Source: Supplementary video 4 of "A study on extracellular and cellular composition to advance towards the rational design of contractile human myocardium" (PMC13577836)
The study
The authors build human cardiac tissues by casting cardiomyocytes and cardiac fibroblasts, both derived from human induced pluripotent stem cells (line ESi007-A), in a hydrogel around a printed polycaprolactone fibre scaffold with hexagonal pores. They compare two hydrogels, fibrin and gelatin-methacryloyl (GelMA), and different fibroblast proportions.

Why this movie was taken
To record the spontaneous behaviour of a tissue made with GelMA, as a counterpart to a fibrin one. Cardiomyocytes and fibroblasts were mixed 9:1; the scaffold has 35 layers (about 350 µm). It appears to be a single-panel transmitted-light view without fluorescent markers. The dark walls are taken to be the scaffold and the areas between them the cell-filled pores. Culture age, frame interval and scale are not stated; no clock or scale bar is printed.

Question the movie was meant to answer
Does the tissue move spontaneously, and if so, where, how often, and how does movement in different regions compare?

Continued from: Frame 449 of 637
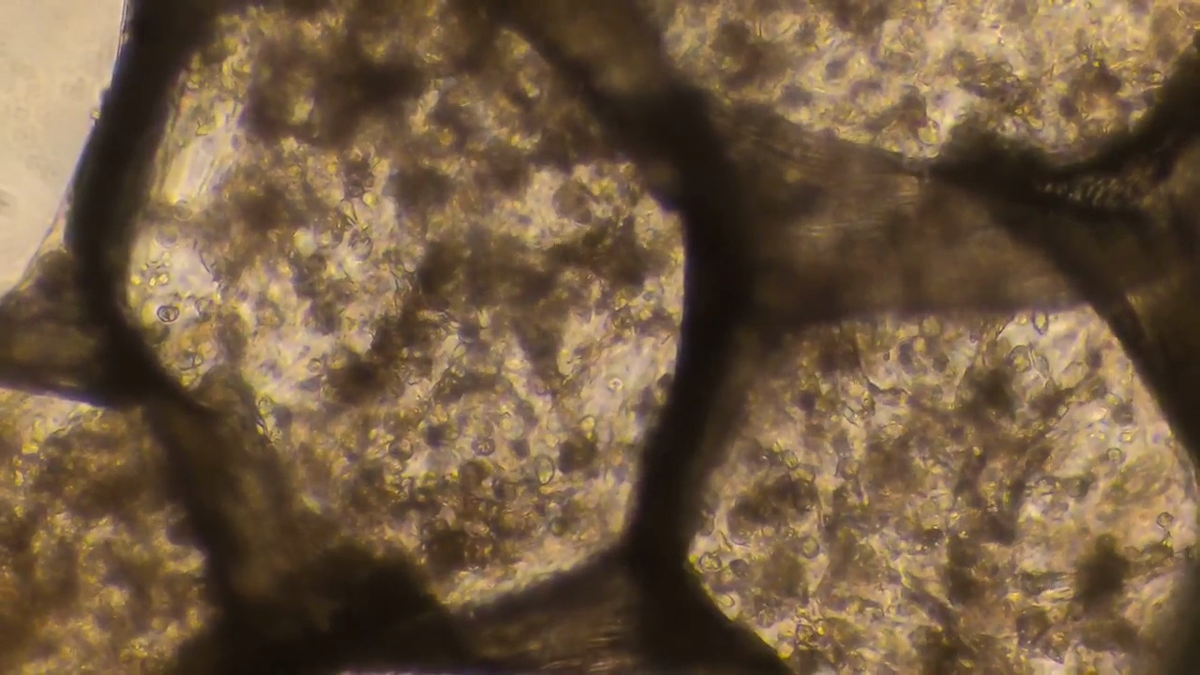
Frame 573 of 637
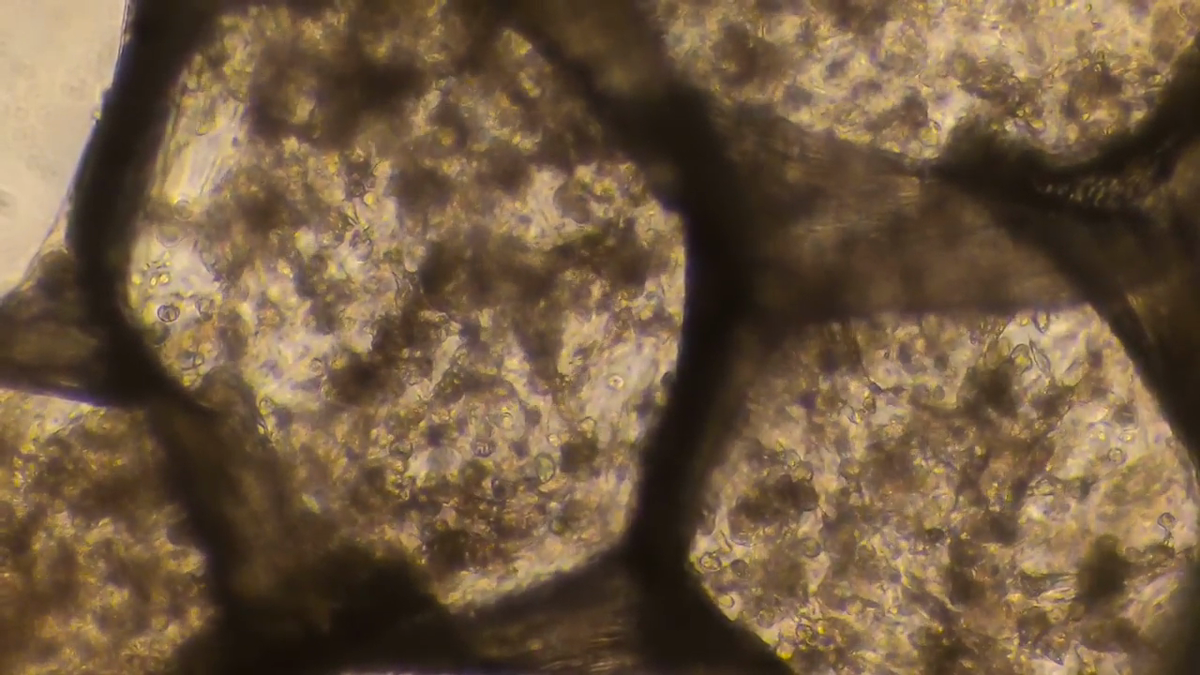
The tissue is still beating spontaneously, about fifteen cycles after its first beat, with no lasting change in its structure. Main beats begin near frames 450, 488, 526 and 562; in the last, cells in the large pore rest through 559, are displaced along the shared wall by 565, remain there at 569 and have largely recoiled by 573. Cycles range here from about 36 to 38 frames and still average about 36 overall, with no clear trend, and cells move as far as in the first beats.

At the peak, the same round cell near the shared wall that sharpened near frame 353 gains a clear outline again, then fades on recoil. This repeatability suggests much the same cardiomyocytes are recruited each beat and strain the gel along the same path. Cells in the right-hand pore shift in the same interval, but the sampling is too coarse to tell which pore leads.

The pore across the strut contracts near frames 481 and 565, continuing its own rhythm of roughly 85 frames. The first falls in a pause of the main beat and the second coincides with one, so the two rhythms drift past each other and are not locked. Even when the main beat pulls on the strut, it does not reset this group visibly.

Cells keep their neighbours and the pores stay filled, so GelMA and scaffold still appear to restore the shape elastically.

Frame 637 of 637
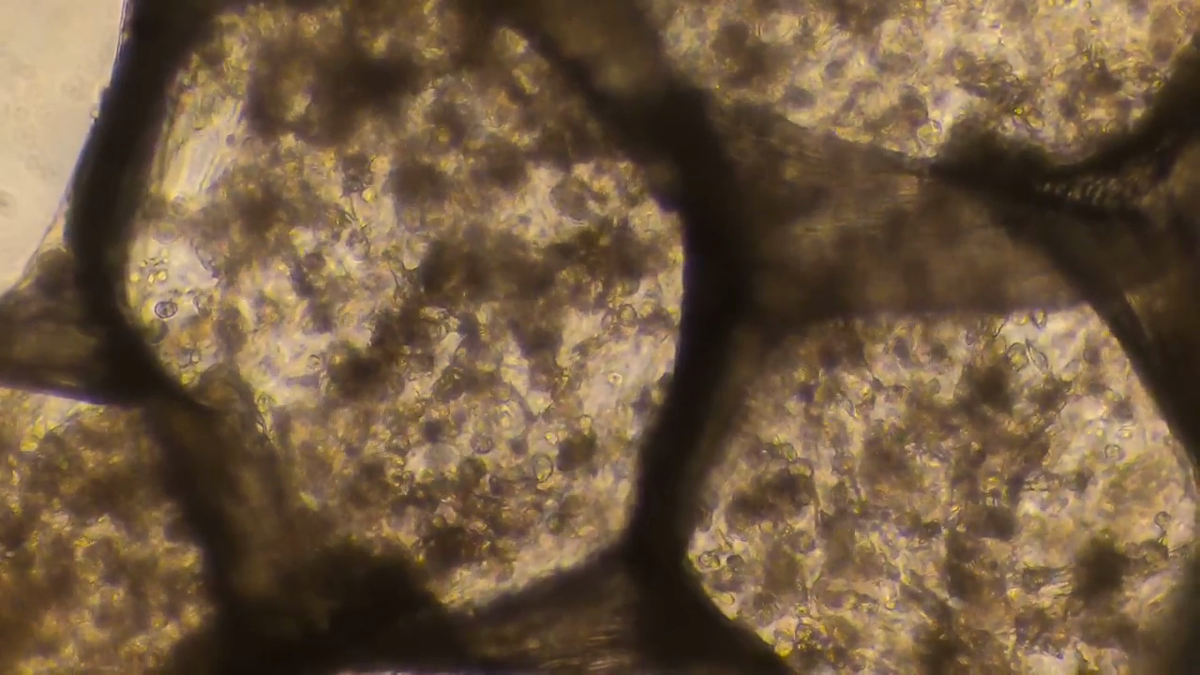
The tissue ends the movie contracting, as its cardiomyocytes begin another spontaneous beat. In the right-hand pore, cells are displaced at frames 601-605, largely back by 609, nearly still through 631, moving by 633 and fully displaced at 637. From the first beat to this one is about 608 frames, or seventeen cycles averaging 35.8 frames. One steady pacemaker probably drives both full pores, perhaps from a cell cluster outside this view.

The right-hand pore repeats its earlier deformation: the curved strand below the strut fades at 601-605, sharpens at rest and fades again at 637, while a compact dark cell or clump lower in the pore becomes crisp. Cells in the large pore have also moved along the shared wall by 637. The strut is carried with them by about half as much as the right-hand pore's cells, and the shared wall by much less.

Between these beats, near frame 585, the far end of the large pore contracts by itself toward its dark cluster while the right-hand pore rests. The tissue therefore has one dominant rhythm with at least one region still beating partly outside it. Matching timing between the full pores suggests coupling but cannot separate electrical spread from mechanical pulling. I see no lasting compaction, and beats per minute and force remain unknown.

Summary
This engineered heart tissue behaves like a self-paced muscle in an elastic frame. Its iPSC-cardiomyocytes probably depolarise spontaneously, shorten and pull surrounding cells through the GelMA; gel and scaffold then restore the shape. The main rhythm gives 17 complete beats and the onset of an eighteenth at the end, with a mean cycle of 35.8 frames and single cycles from 32 to 38. At half height each displacement lasts about 10 frames, so cells rest for roughly 70% of the cycle by that measure. Displacement and recoil each take about four frames, and the distance moved stays constant, without visible fatigue, compaction or detachment. Two other groups contract outside this rhythm: the pore across the strut, about every 85 frames, and the far end of the large pore, less regularly (clearest near 19, 193, 329 and 585). Brief shifts near 339 and 435 move walls and cells together and are not beats. Cell types, calcium and voltage are not visible here.

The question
The movie answers partly. The tissue clearly moves spontaneously: compare rest at frames 9 and 443 with displacement at 31 and 637. Regions differ. Cells in the right-hand pore move farthest, roughly 1% of the pore's width, and those in the large pore a little over half as far. The strut moves about half as far as the right-hand pore's cells, and the shared wall about a fifth. The two full pores beat together; their average onsets differ by under one frame, too little to name a leader at this sampling. The pore across the strut joins the main beat only weakly and keeps its own rhythm. Timing therefore does not extend uniformly across the scaffold. In the full pores, electrical coupling and mechanical tugging remain indistinguishable; mechanical communication between beating cardiomyocyte aggregates has been reported (PMC8313529). Beats per minute need the frame interval, and nothing can be compared with fibrin here.

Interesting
First, the group across the strut contracts near frames 57, 143, 227, 315, 395, 481 and 565. Its period is about 2.4 main cycles, so it falls at every phase of the main beat and is unlikely to be simple conduction block passing every second or third beat. It is probably a separate pacemaker, electrically isolated by the scaffold wall or by sparse cell contacts. Fairly sure of the timing, moderately of the cause; calcium imaging of both pores, with one paced, would test it.

Second, cells in both full pores move in the same general direction, along the shared wall and, in the right-hand pore, toward the strut, rather than converging within each pore. Much of this tissue may be dragged by stronger cardiomyocytes outside the view. By contrast, the local twitches do converge on dark clusters, as expected of an active source. The same cells also change focus at each beat, so some motion is in depth. The directions are fairly sure, the source is not; wider displacement mapping, then cutting between pores, would test it.

Third, the main interval varies, with two short cycles between frames 168 and 234 followed by a longer one of 38. This could reflect ordinary pacemaker fluctuation or influence from the other groups. The variation is fairly sure if frames are evenly spaced, its cause is not; long timed recordings of voltage or calcium, with and without electrical pacing, would separate these.

